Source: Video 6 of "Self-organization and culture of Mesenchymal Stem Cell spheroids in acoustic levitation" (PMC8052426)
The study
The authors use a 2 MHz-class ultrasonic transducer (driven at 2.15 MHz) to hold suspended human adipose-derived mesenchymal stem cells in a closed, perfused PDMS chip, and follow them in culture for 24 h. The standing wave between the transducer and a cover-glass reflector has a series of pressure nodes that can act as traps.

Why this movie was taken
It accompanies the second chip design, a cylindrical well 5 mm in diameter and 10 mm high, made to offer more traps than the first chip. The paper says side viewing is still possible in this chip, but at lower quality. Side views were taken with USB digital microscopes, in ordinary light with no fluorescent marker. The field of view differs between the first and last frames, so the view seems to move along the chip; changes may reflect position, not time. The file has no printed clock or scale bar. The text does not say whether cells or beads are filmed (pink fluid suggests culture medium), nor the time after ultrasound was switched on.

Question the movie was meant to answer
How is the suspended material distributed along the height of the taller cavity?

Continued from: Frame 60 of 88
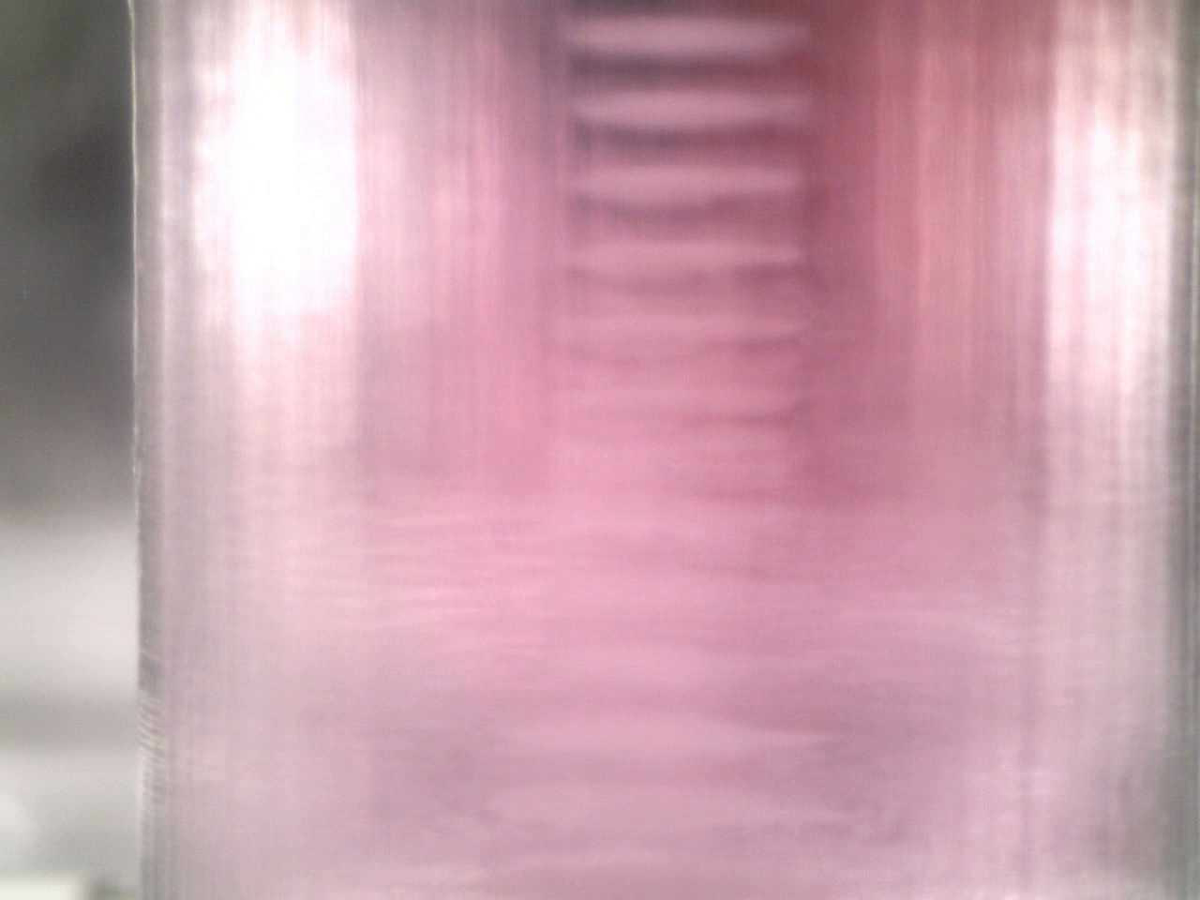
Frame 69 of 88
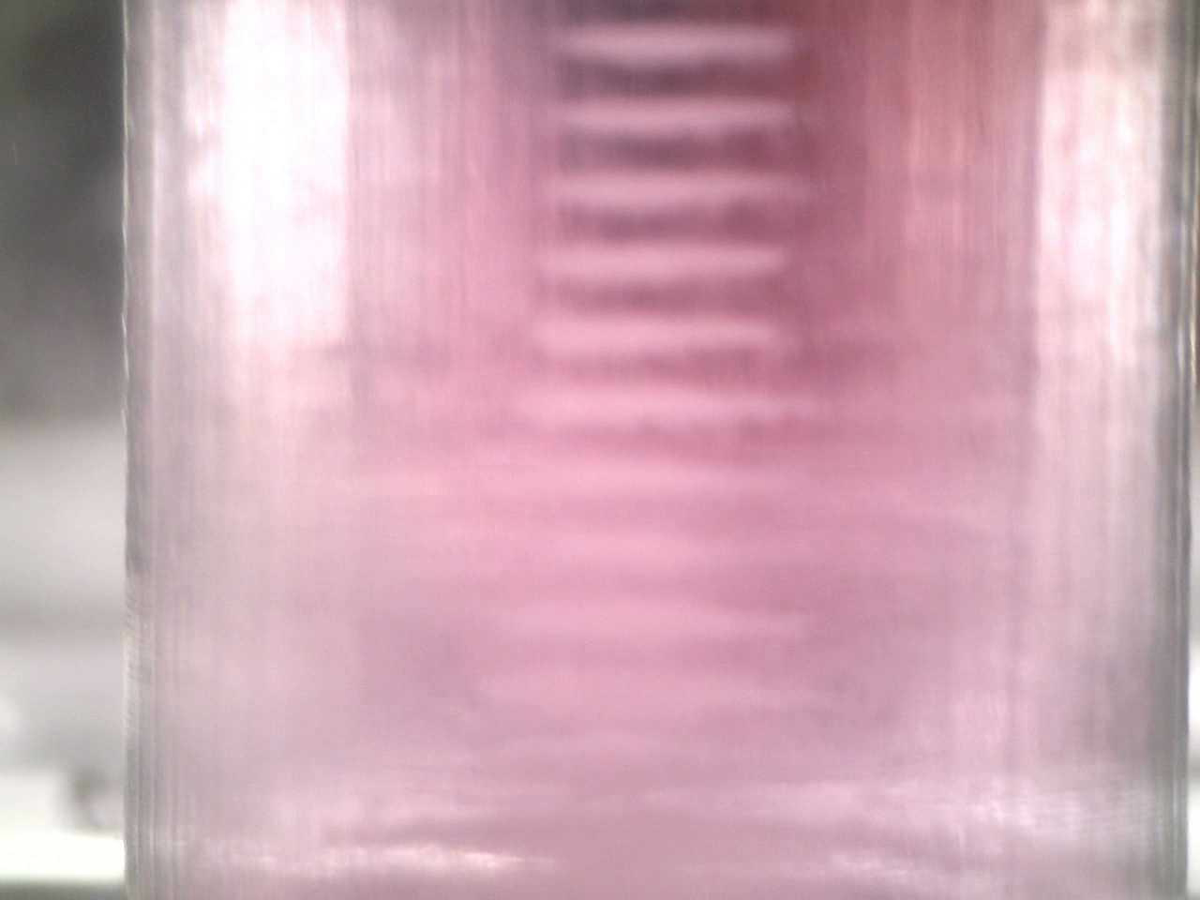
The standing wave now proves to hold material deep into the lower well. The view descends a little under two layer spacings, and the stretch that separated the sharp lenses from the faint lower bands resolves into an unbroken, evenly spaced series. This makes the bands much more likely to be filled nodes than reflections, giving about twenty-four layers. Below the last clear band only one fainter band shows, less than a full spacing lower and so a doubtful layer. About two more spacings come into view beneath it without a distinct layer, but glare and wall texture there may hide one, and the chip's foot is still out of sight, so how far trapping falls short of the base is open.

The lenses sharpen again at each pause and stay still, confirming that their earlier fading was blur. Thin wisps beside a few lens tips also keep their places and could be loosely gathered cells or beads, or wall scratches. The lower layers still look broader and slightly off line, consistent with weaker or tilted lateral trapping, but the broadening begins where the wall smears the view. Adhesion still cannot be judged.

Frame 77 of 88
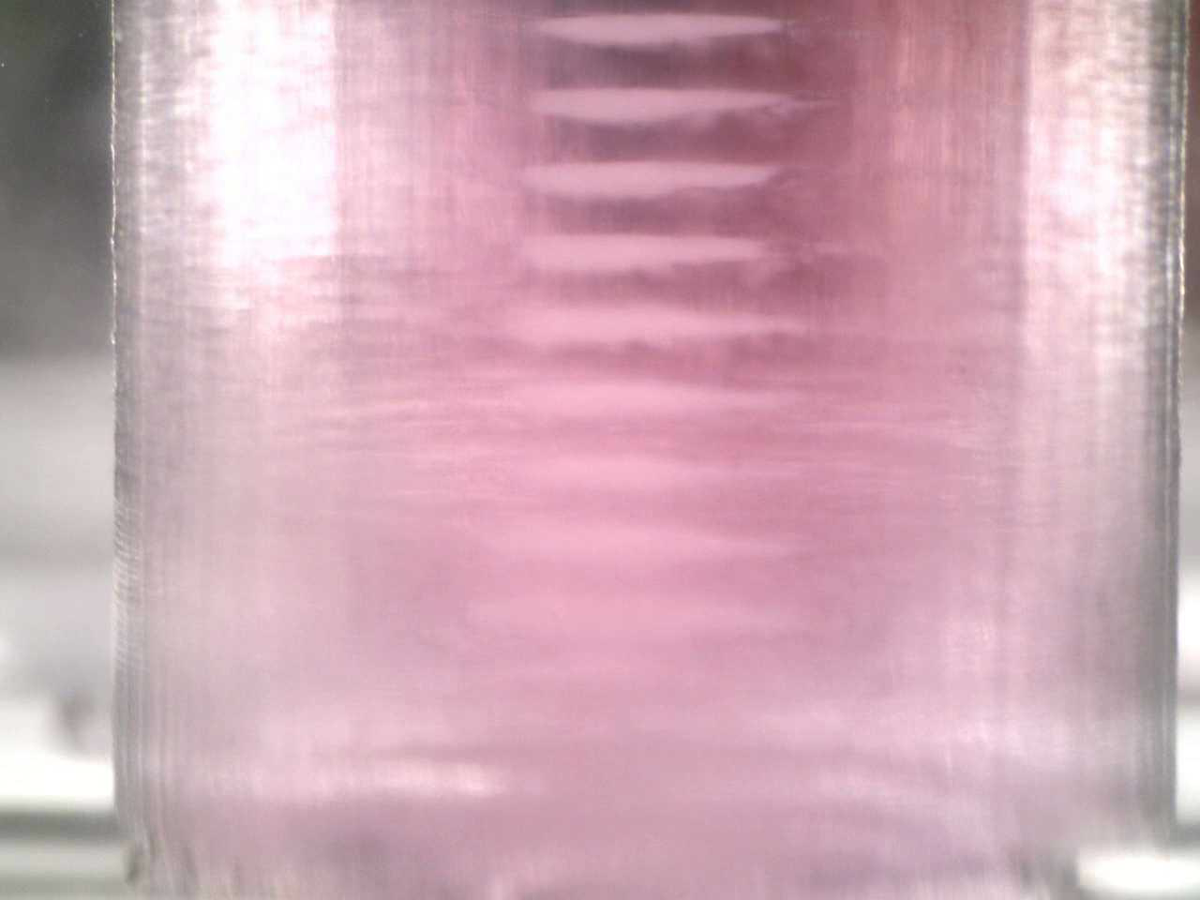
The standing wave still holds the evenly spaced layers in place as the survey descends a little over one layer spacing. Layers, wall texture and base rise together, so no layer visibly sinks or merges. The lens edges reappear when motion stops, so their softening is again blur rather than dispersal.

The lowest clear band keeps step with the stack, with at most one fainter band below it, so the count stays near twenty-four. The chip's lower edge is now in view, below the band of glare. This leaves about two and a half to three and a half spacings without a distinct layer. Traps there could be weak, sparsely filled or hidden by the glare and rough wall.

Fine streaks cross the lower layers and run well beyond them, as wall texture would. Smearing therefore probably explains some of their extra width, making weaker lateral trapping less certain.

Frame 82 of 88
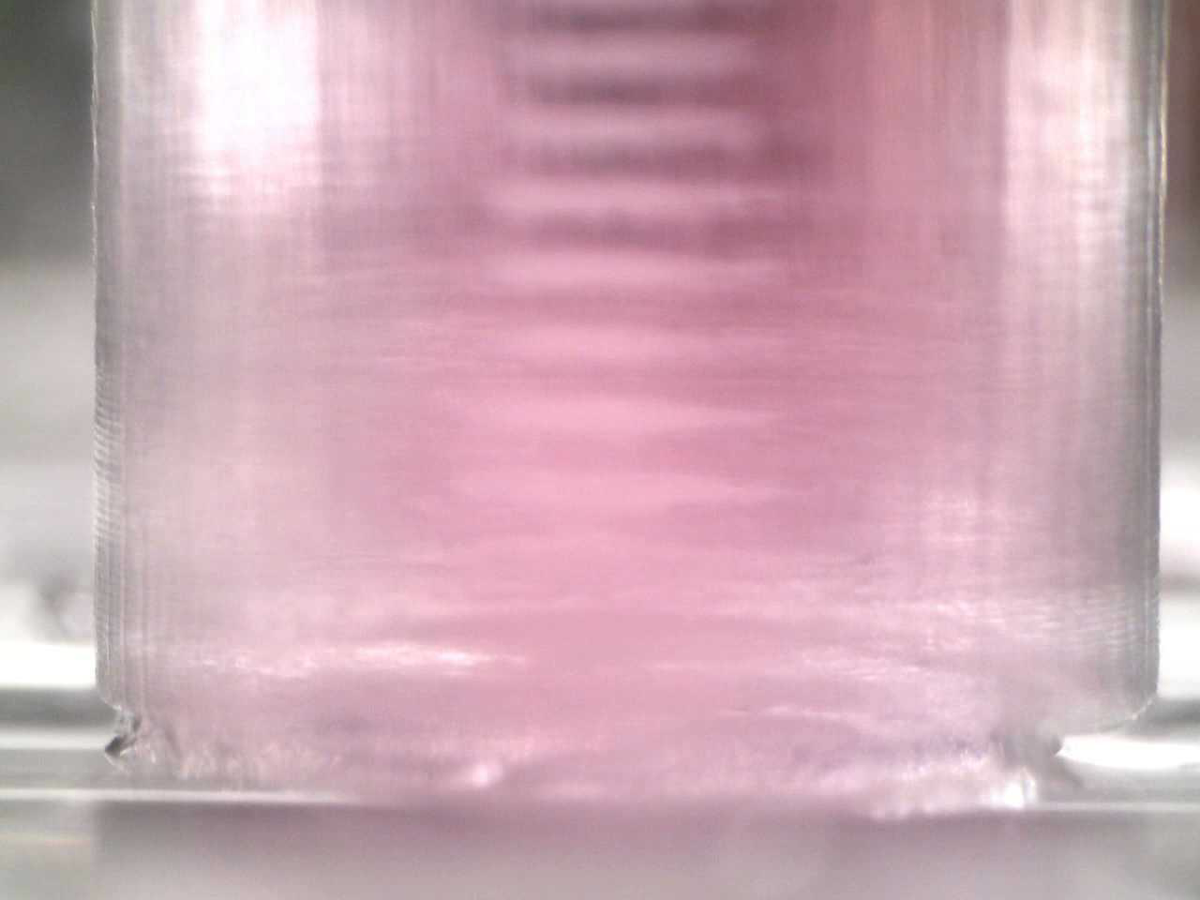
The standing wave keeps the stack steady while the survey goes down about one and two-thirds layer spacings, in two steps, and reaches the foot of the chip. Every layer rises with the rough corner of the chip base. Between the steps, the lenses are crisp and motionless, so radiation force still balances their weight; their smooth bar shape at the end is motion blur.

No new filled node appears. The lowest clear band and the fainter one below it are those noted before, so the count stays near twenty-four. With the contact line between chip and supporting plate now exposed, the last faint band lies about three and a half spacings above that line, and the last clear one just over four, or roughly 1.2 to 1.5 mm if nodes are 0.35 mm apart. From the top of the chip to this line is about 28 spacings, or 9.8 mm, close to the stated 10 mm cavity. A solid floor therefore probably explains little of the gap; weak or unfilled traps near this end, or layers hidden by glare and the rough wall, are more likely. No sedimented cell bed can be distinguished, but one could be hidden too.

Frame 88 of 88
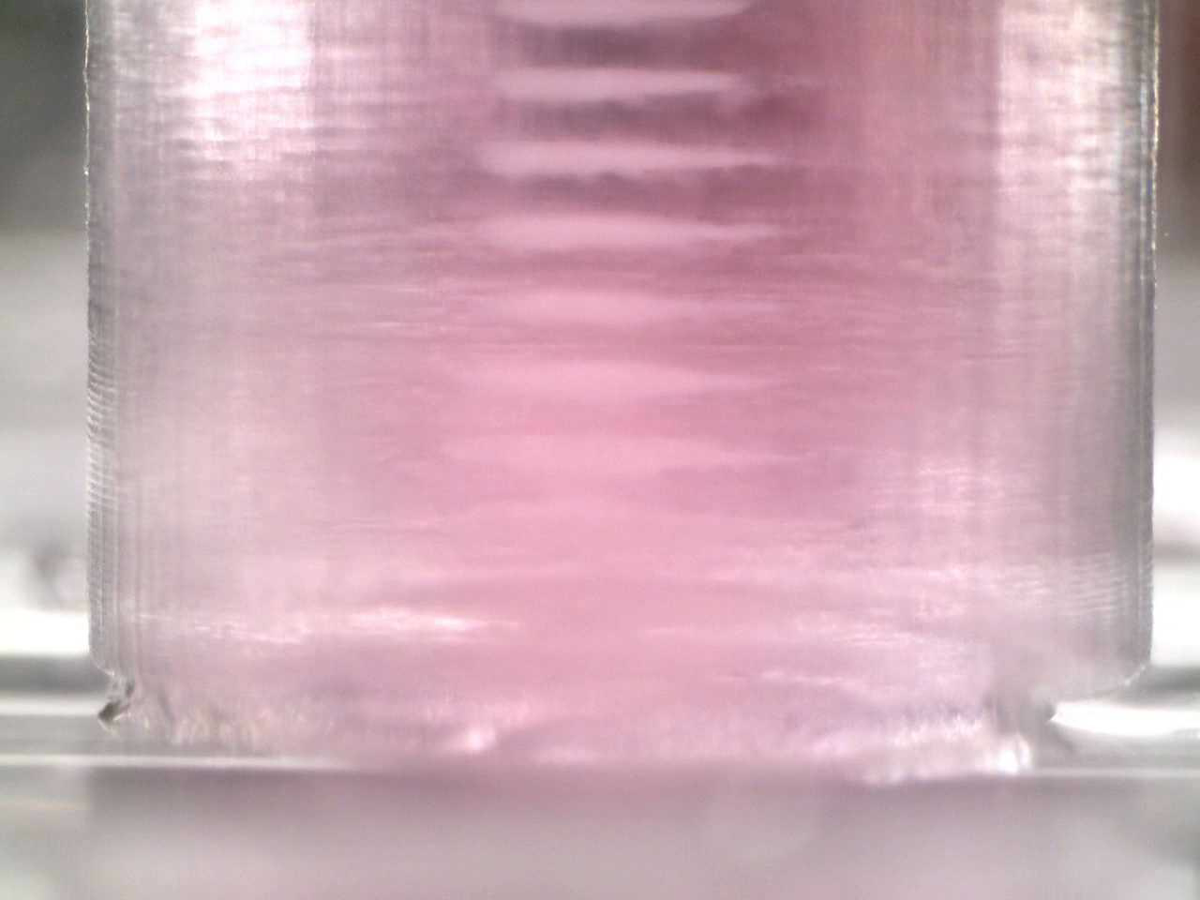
The standing wave still holds the layers at the lower end of the stack as the survey ends, about half a layer spacing further down. The lenses stay crisp and still through a pause, rise together with the chip base, and come out sharp again at rest, so nothing visibly sinks, merges or disperses. The ragged underside and small side wisp on two of the lenses reappear unchanged, as expected if streaming is weak there, though wall marks could look similar.

No new filled node appears. The lowest clear band remains just over four spacings above the plate, so the gap below it is still ambiguous between weak traps and hidden layers, with floor thickness a smaller possibility.

Over the whole survey, every clearly resolved node was occupied, twenty-four in all with one more doubtful, from thin sheets above to narrower, thicker lenses below. Trapping therefore spans most of the height, with uneven layer shape. The movie cannot show whether this is cells or beads, nor whether the layers are cohesive or viable.

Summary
The ultrasonic standing wave holds suspended particles, probably stem cells, in a vertical stack. Dense, stiff particles are pushed to pressure nodes and supported there against gravity, while weaker lateral forces gather them near the axis. In other levitation work, trapped cells gather N-cadherin and NCAM at their contacts within minutes (PMC6266922); that step is not visible here.

Trapping was already established in frame 1, so the movie surveys position in the well and not aggregation over time. Frames 1–25 show thin, wavy sheets in the upper well giving way to narrower lenses. Frames 25–55 add further filled nodes of similar width. Frames 60–88 follow blurred layers toward the base, the lower bands resolving as probable layers by frame 69. The layers stayed fixed relative to the chip, with no visible sinking, merging or dispersal, so radiation force balanced weight throughout. No clock is available. Cell identity, adhesion and viability remain unknown.

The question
The movie answers partly. The material forms twenty-four regularly spaced layers, with one more doubtful, over about four fifths of the height, and no resolved node is empty. Chip top to plate spans about 28 layer spacings, or 9.8 mm if nodes lie 0.35 mm apart, close to the stated 10 mm. The first layer lies one spacing below the top. Distribution is regular in spacing but uneven in shape: broad sheets above (frame 1), compact lenses lower down (frames 25 and 55). Frames 69 and 88 carry the stack to about four spacings above the plate, where weak traps and glare cannot be separated; a solid floor probably explains little of this gap. Layer outlines do not give cell numbers, so evenness of loading is unmeasured.

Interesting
1. The top sheets are about a fifth wider, thinner and wavier than the lenses below (frames 1 and 25). The lenses look about six times wider than thick. In a timed 24 h recording from this study, layers begin about twelve times wider than thick, pass through similar proportions after about five hours, and round up to below two; in another, they stay flat for 93 h. The lenses could therefore be partly compacted cells, or simply more heavily loaded traps, and refraction may stretch their width. Test: image one layer over time, from two sides, then recover layers for counting and hypoxia staining.

2. The irregular sheets lie near the side tubing and bubble, and the stack's axis drifts sideways with depth. Inflow or a bubble-distorted field could shape the upper layers; a tilted beam could explain the drift. Confidence is low. Test: stop flow, remove the bubble, tilt the transducer and map the field with tracer beads.

3. Some lower lenses have ragged undersides and wisps (frame 88), possibly loosely attached cells or incomplete compaction. Confidence is low, since wall marks could look similar. Test: follow one layer for hours with and without cadherin blocking, then switch off the ultrasound and see whether it stays intact.

4. Small bodies sit midway between layers near the axis (frames 36 and 44), as in two other recordings of this study. Lipid or silicone particles would collect at these antinodes (PMC5378755, PMC3706277), so the wave may sort debris away from cells. Confidence is moderate. Test: stain for lipid, and see whether the bodies rise or disperse when the ultrasound stops.

